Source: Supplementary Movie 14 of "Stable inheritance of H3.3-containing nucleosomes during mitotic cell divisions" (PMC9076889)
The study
The authors label existing (parental) histone H3.1 or H3.3 in living mouse embryonic stem cells, follow single cells by live imaging through one cell cycle, and test how replication-fork proteins and histone chaperones affect what becomes of the old histones.

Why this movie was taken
It shows one of the double mutants, to be compared with wild type and single mutants. The cells carry Mcm2-2A (a histone-binding mutation in the helicase subunit Mcm2) together with a knockout of Pole3 (a DNA polymerase epsilon subunit). Endogenous H3.3 (H3f3b) is fused to a SNAP tag and was labelled for 30 min with the dye TMR (red), then the dye was washed out, so red marks H3.3 present at labelling, not H3.3 made later. Single panel, spinning-disk confocal; each frame is a maximum projection of a z-series (3 µm steps, 21 µm depth). Methods: one frame every 20 min for up to 16 h, beginning at least 4 h after labelling; no clock is printed. Scale bar 10 µm.

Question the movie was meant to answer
What happens to the labelled H3.3 in individual cells of this double mutant over one cell cycle, including division?

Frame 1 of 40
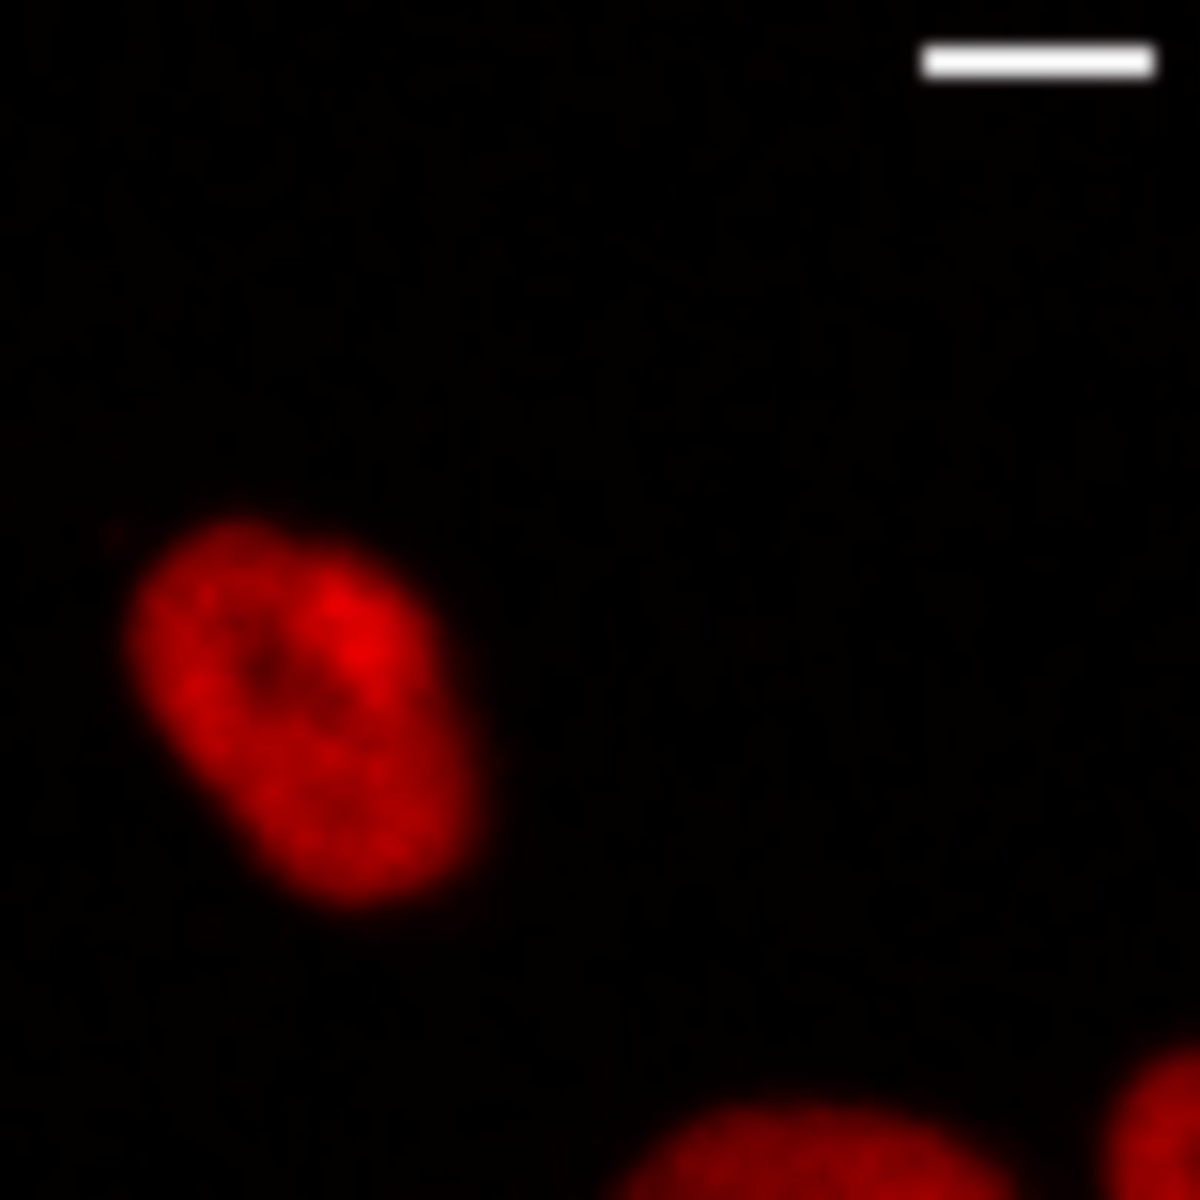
This is the nucleus of a living mouse embryonic stem cell whose chromatin carries old H3.3, the variant that HIRA and DAXX–ATRX deposit independently of replication, mainly at active genes, regulatory elements, telomeres and other repeats. TMR is covalently bound to H3.3-SNAP made before the wash, so the signal can only be kept, moved, lost or shared between daughters. When a fork passes, nucleosomes are disrupted and their old H3–H4 must be recaptured. In other work, Mcm2 helps pass them to the lagging strand and Pole3–Pole4 to the leading strand. This cell has both routes impaired, so the test is whether old H3.3 still stays in chromatin through S phase and is then split at mitosis. Transcription-coupled turnover could also remove it, and bleaching could mimic loss.

The central cell is in interphase: its labelled H3.3 fills a smooth oval nucleus about 18 µm long, with no condensed chromosomes and no evident signal in the cytoplasm, as expected if most of it is in chromatin. The dim pocket is probably a nucleolus, poor in nucleosomes. The brighter flank may be denser or H3.3-rich chromatin, or simply a thicker part of the nucleus in projection. Two neighbours, cut off by the field edge, are also in interphase by their visible parts. One frame cannot place any of them in G1, S or G2.

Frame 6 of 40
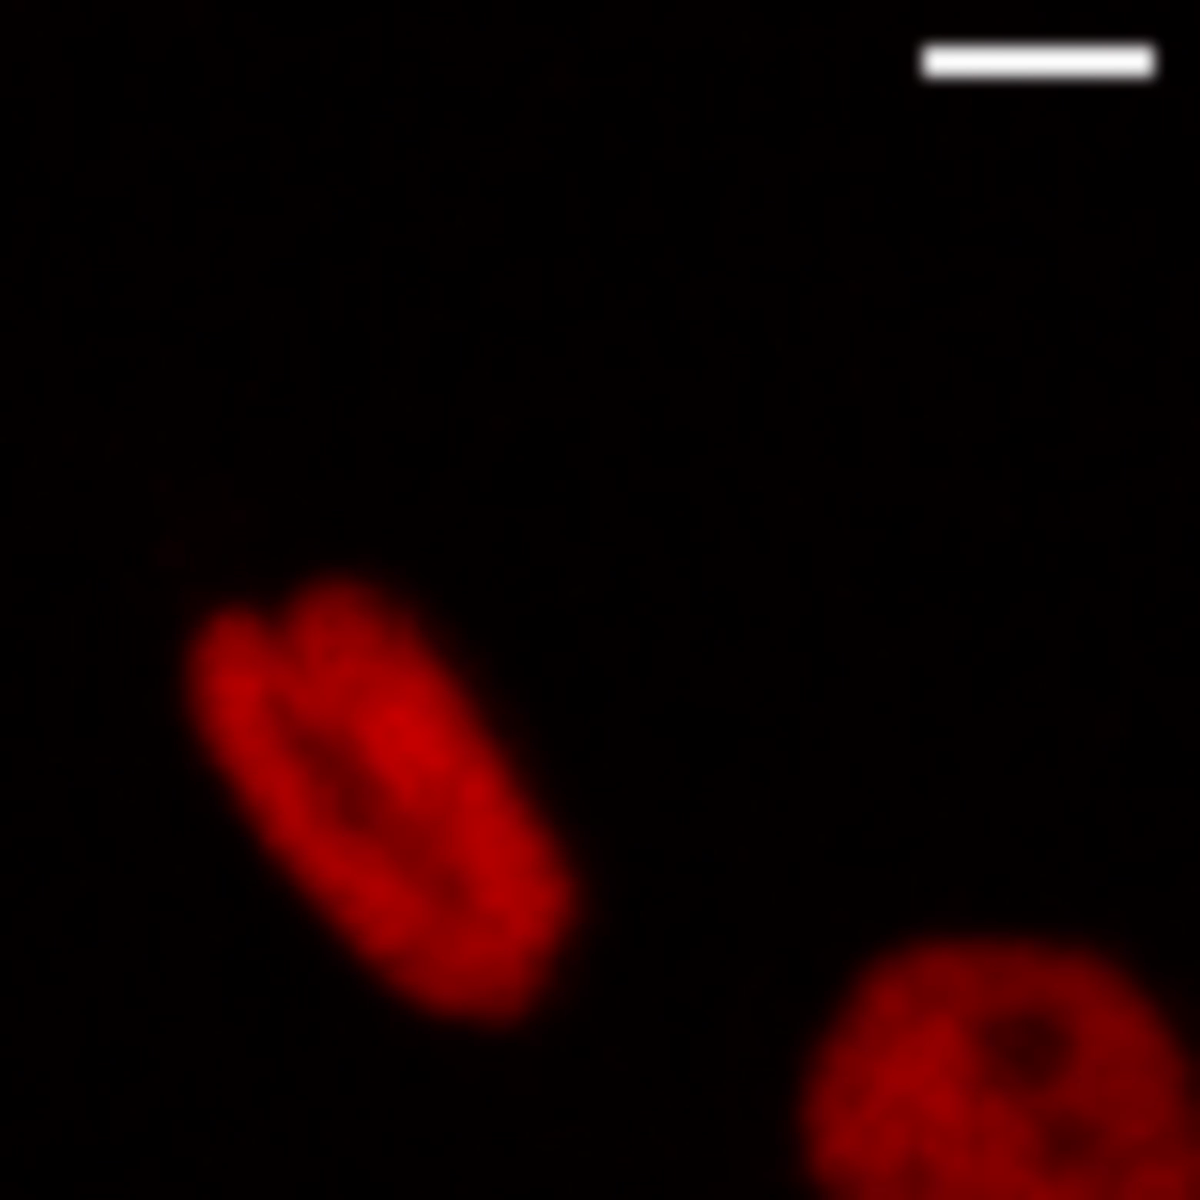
Over about 100 min the central cell stays in interphase and keeps its old H3.3 in chromatin, while its nucleus is reshaped. A shallow shoulder at one end deepens within the first 40 min into a cleft that persists, and the nucleus becomes longer and narrower, from about 18 by 12 µm to about 21 by 11 µm. This is not division: the chromatin is uncondensed and still one continuous body. Cytoskeletal forces are probably folding the envelope as the cell moves or changes shape; mouse embryonic stem cell nuclei have little lamin A/C and deform easily. The dim pocket now forms a groove running in from the cleft, so it may be partly an envelope fold rather than only a nucleolus, as I suggested earlier.

The brightest flank has faded, but the signal summed over the projected nucleus is unchanged, so reshaping has spread the H3.3 more evenly and no loss is shown. One neighbour drifts into view, still in interphase with probable nucleoli; the other has left.

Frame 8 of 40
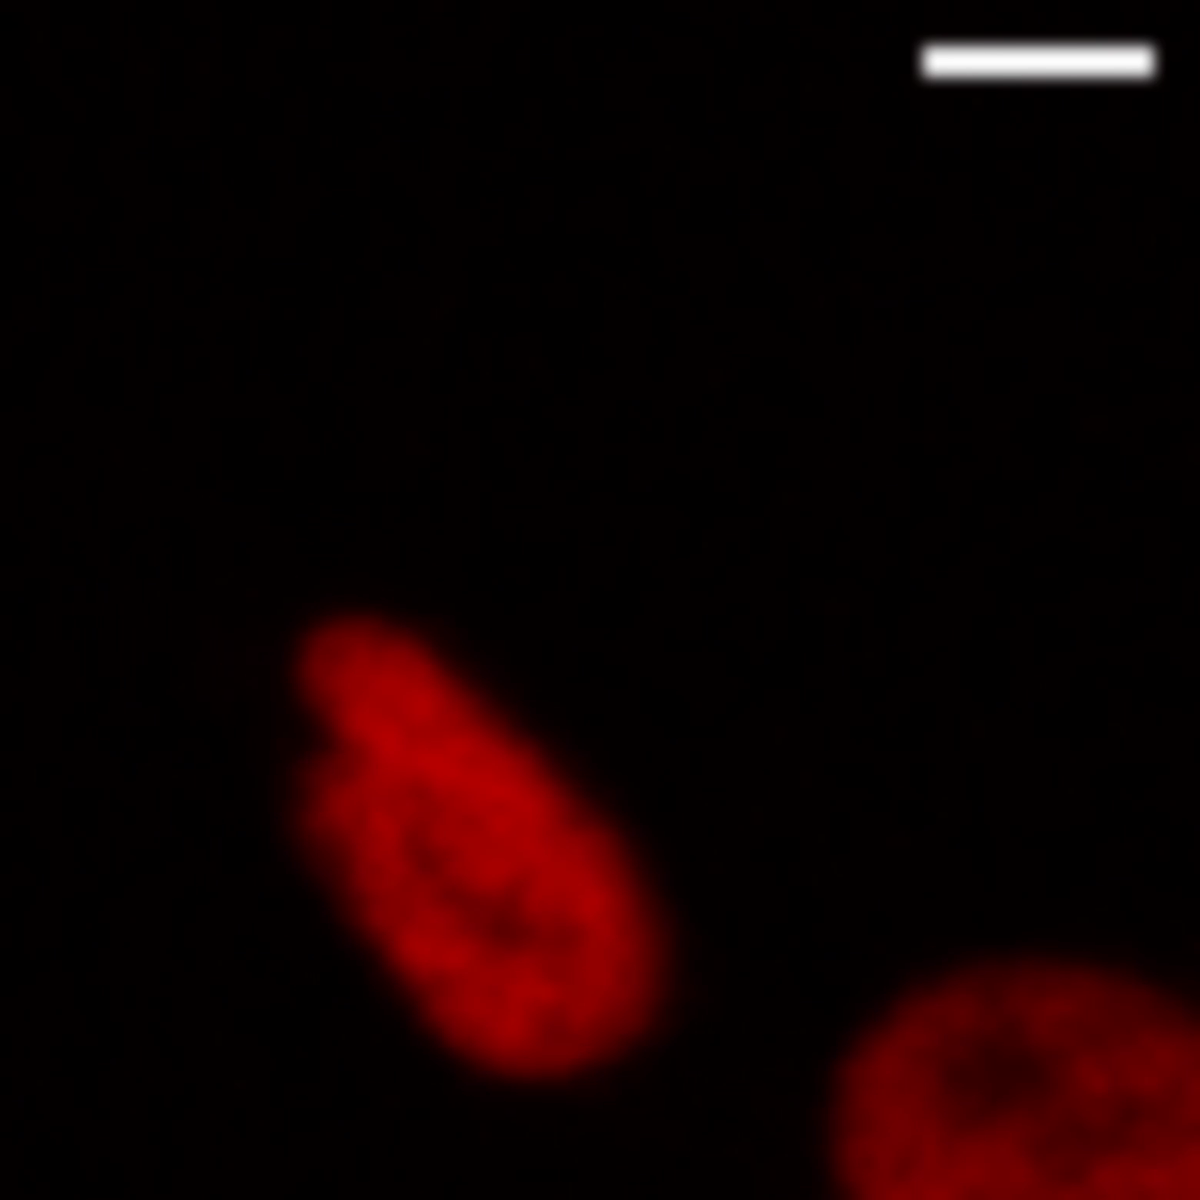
The central cell remains in interphase and holds its old H3.3 in chromatin while its nucleus keeps deforming. Over 40 min the two lobes beside the cleft become unequal: one extends as a blunt projection and the other is left as a shoulder behind it. The whole nucleus moves about 5 µm toward the neighbour with its broad end leading, so the cytoskeleton is probably pulling or pushing a soft nucleus as the cell migrates, leaving a narrower trailing end.

The long groove breaks up, but dim patches remain deep in the nucleus, away from the cleft. This suggests that a fold made much of the groove, with nucleoli probably accounting for the patches.

H3.3 signal becomes more even in the central nucleus with only slight fading, which thinning or reorientation could explain. The neighbour fades more and its nucleolar edges blur, so it may be leaving the imaged depth; its dimming is not evidence of H3.3 loss.

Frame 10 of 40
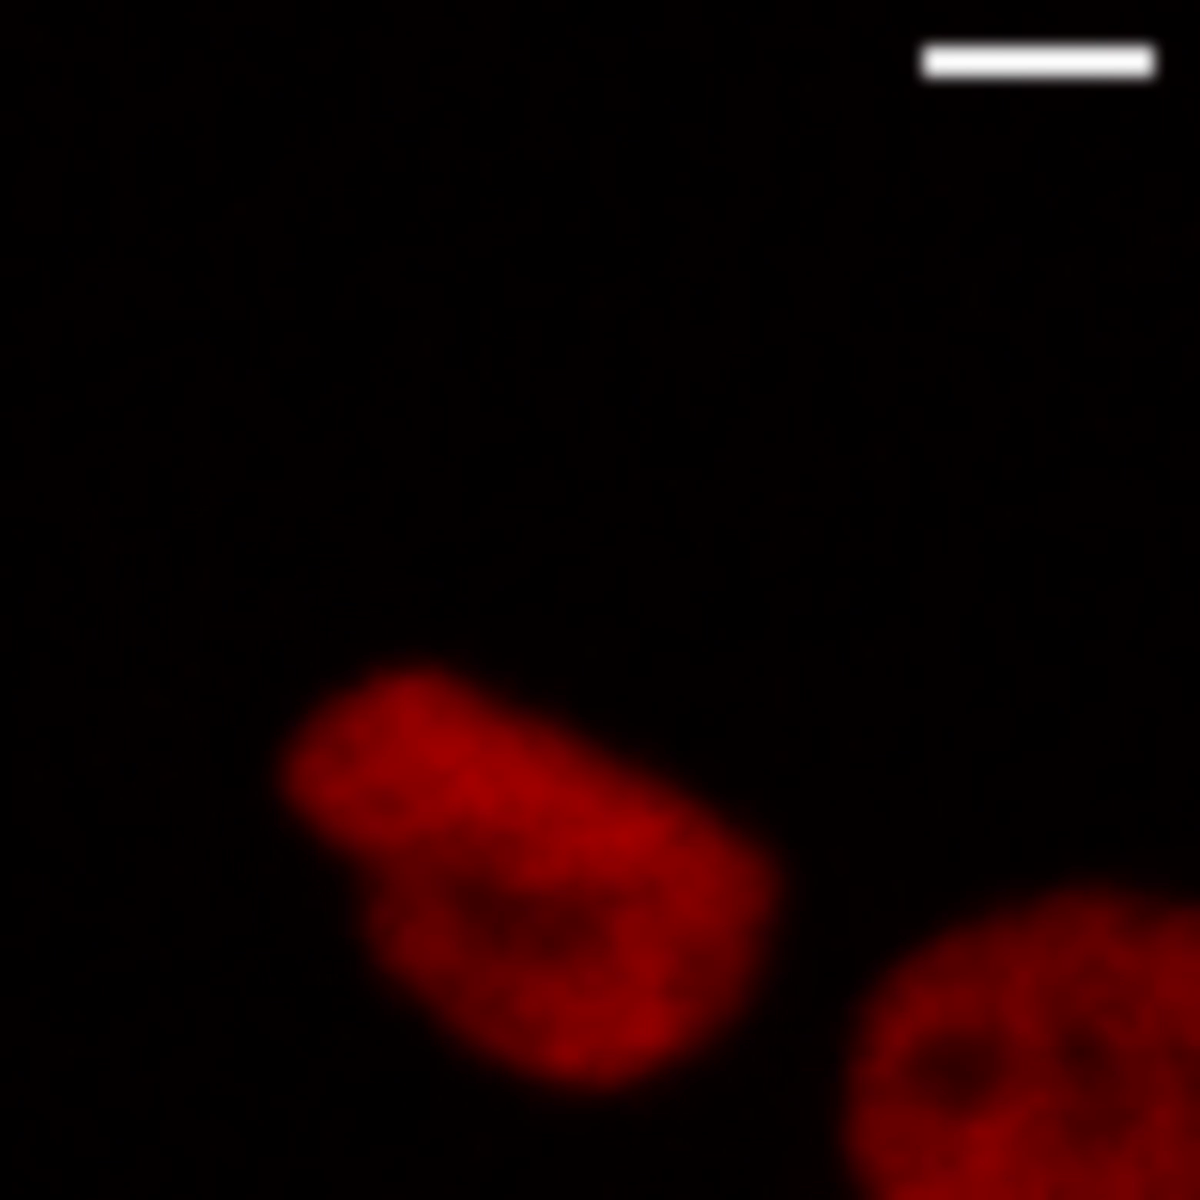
The central cell is still in interphase, and its soft nucleus changes from a narrow, elongated form to a broader one while keeping its old H3.3 in chromatin. Most of the change comes in the first 20 min: the long axis swings through most of a total of roughly 20–25°, the blunt projection thickens and the other half fans out, so the projected area grows by about a fifth. Rolling or flattening as the cell moves is the likeliest cause; growth during S phase would be slower, though this cannot exclude it.

H3.3 dims unevenly, most in the half beside the cleft and least along the opposite flank, but the signal summed over the projected nucleus stays within about 2%. The same H3.3 spread over a wider outline explains this better than replication-linked loss. The dim patches merge into one pocket, probably nucleolar, with the fold perhaps contributing.

The neighbour brightens slightly and two probable nucleoli sharpen. Since it cannot gain old H3.3, its earlier dimming was at least partly a depth effect.

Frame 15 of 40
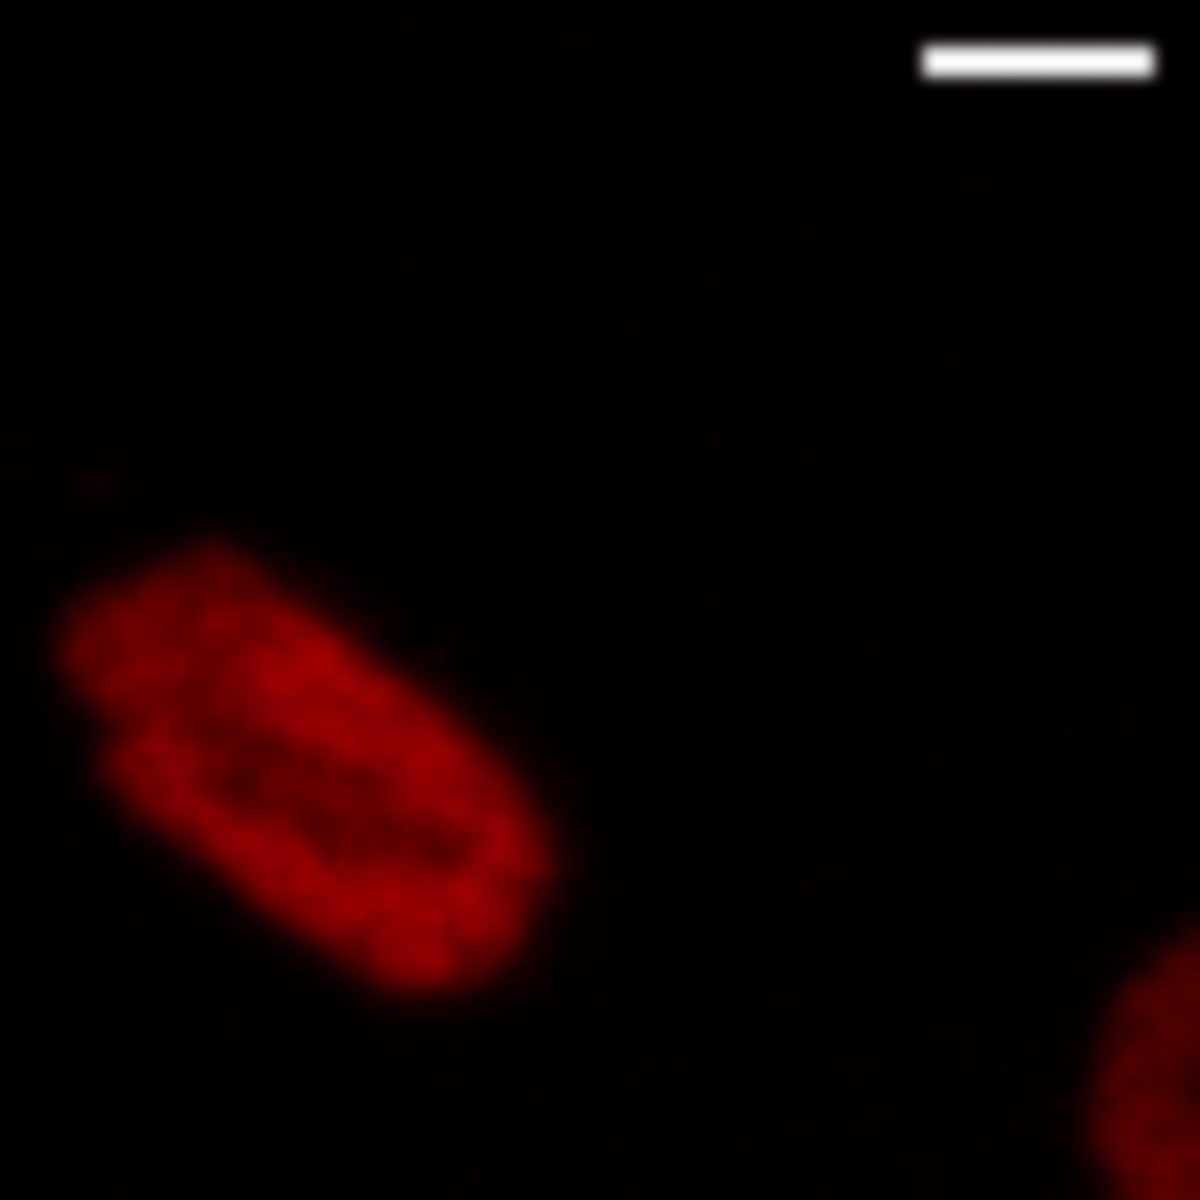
The central cell is still in interphase and keeps its old H3.3 in chromatin, while it and the neighbour move apart. The neighbour starts to withdraw after about 40 min. The central nucleus mostly holds its place, then shifts about 9 µm in the last 20 min, with the cleft end now leading. Because the two nuclei move in opposite directions, stage drift cannot explain the separation; the cells probably lost contact or migrated.

The nucleus narrows again, and its two lobes lie side by side around a lengthwise groove. At 40 min, a thin slit in line with the cleft is nearly free of H3.3. In a maximum projection, this means little labelled chromatin at any depth, so the fold probably cut deep there and then partly closed. I gave nucleoli too much weight in the last note; the fold probably makes much of this pocket.

H3.3 dims in one lobe, then recovers. Since old label cannot be replenished, geometry or focus explains that dip better than histone loss.

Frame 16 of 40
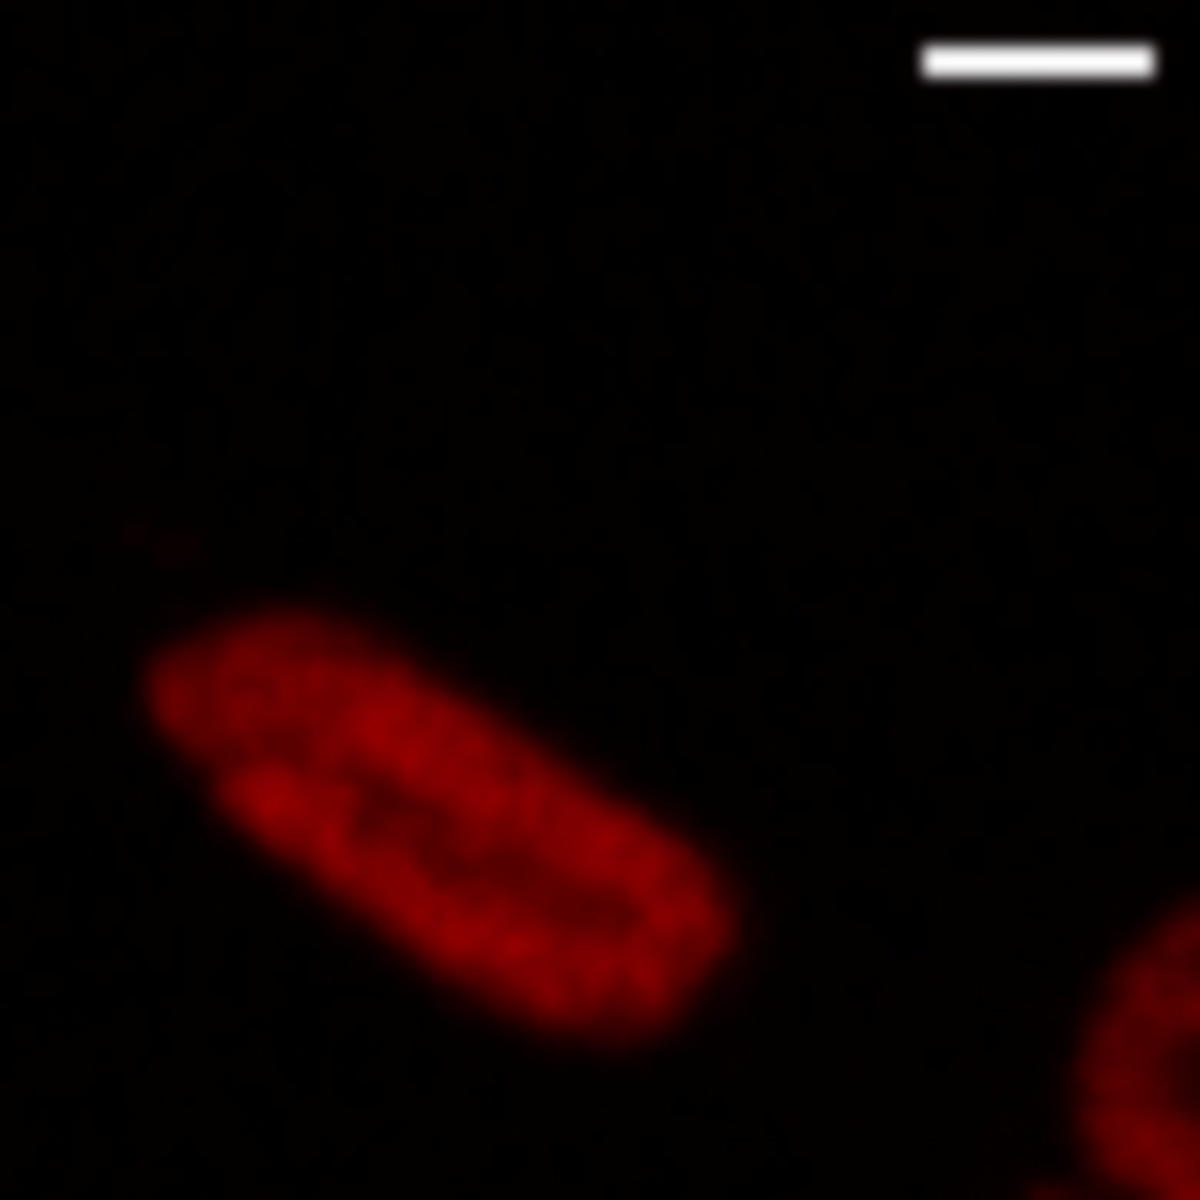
The central cell reverses direction while still in interphase, and its soft nucleus stretches without any obvious loss of old H3.3. In 20 min the nucleus moves about 6 µm back toward the neighbour, with the cleft end now trailing. The neighbour barely shifts, so stage drift does not explain this; back-and-forth cell movement, or motor forces on the nucleus within a stretched cell, probably does. After the last interval I thought the cells might have lost contact or migrated apart, but the separation was at least partly temporary.

The nucleus lengthens from about 24 to 28 µm and narrows slightly, as if pulled along its axis. The two lobes resemble parallel plates, but chromatin joins them at the leading end and stays uncondensed, so this is a folded interphase nucleus rather than anaphase. H3.3 is slightly dimmer at its brightest points and more evenly spread, which stretching explains. The groove persists through the move, fitting a fold, though nucleoli may contribute.

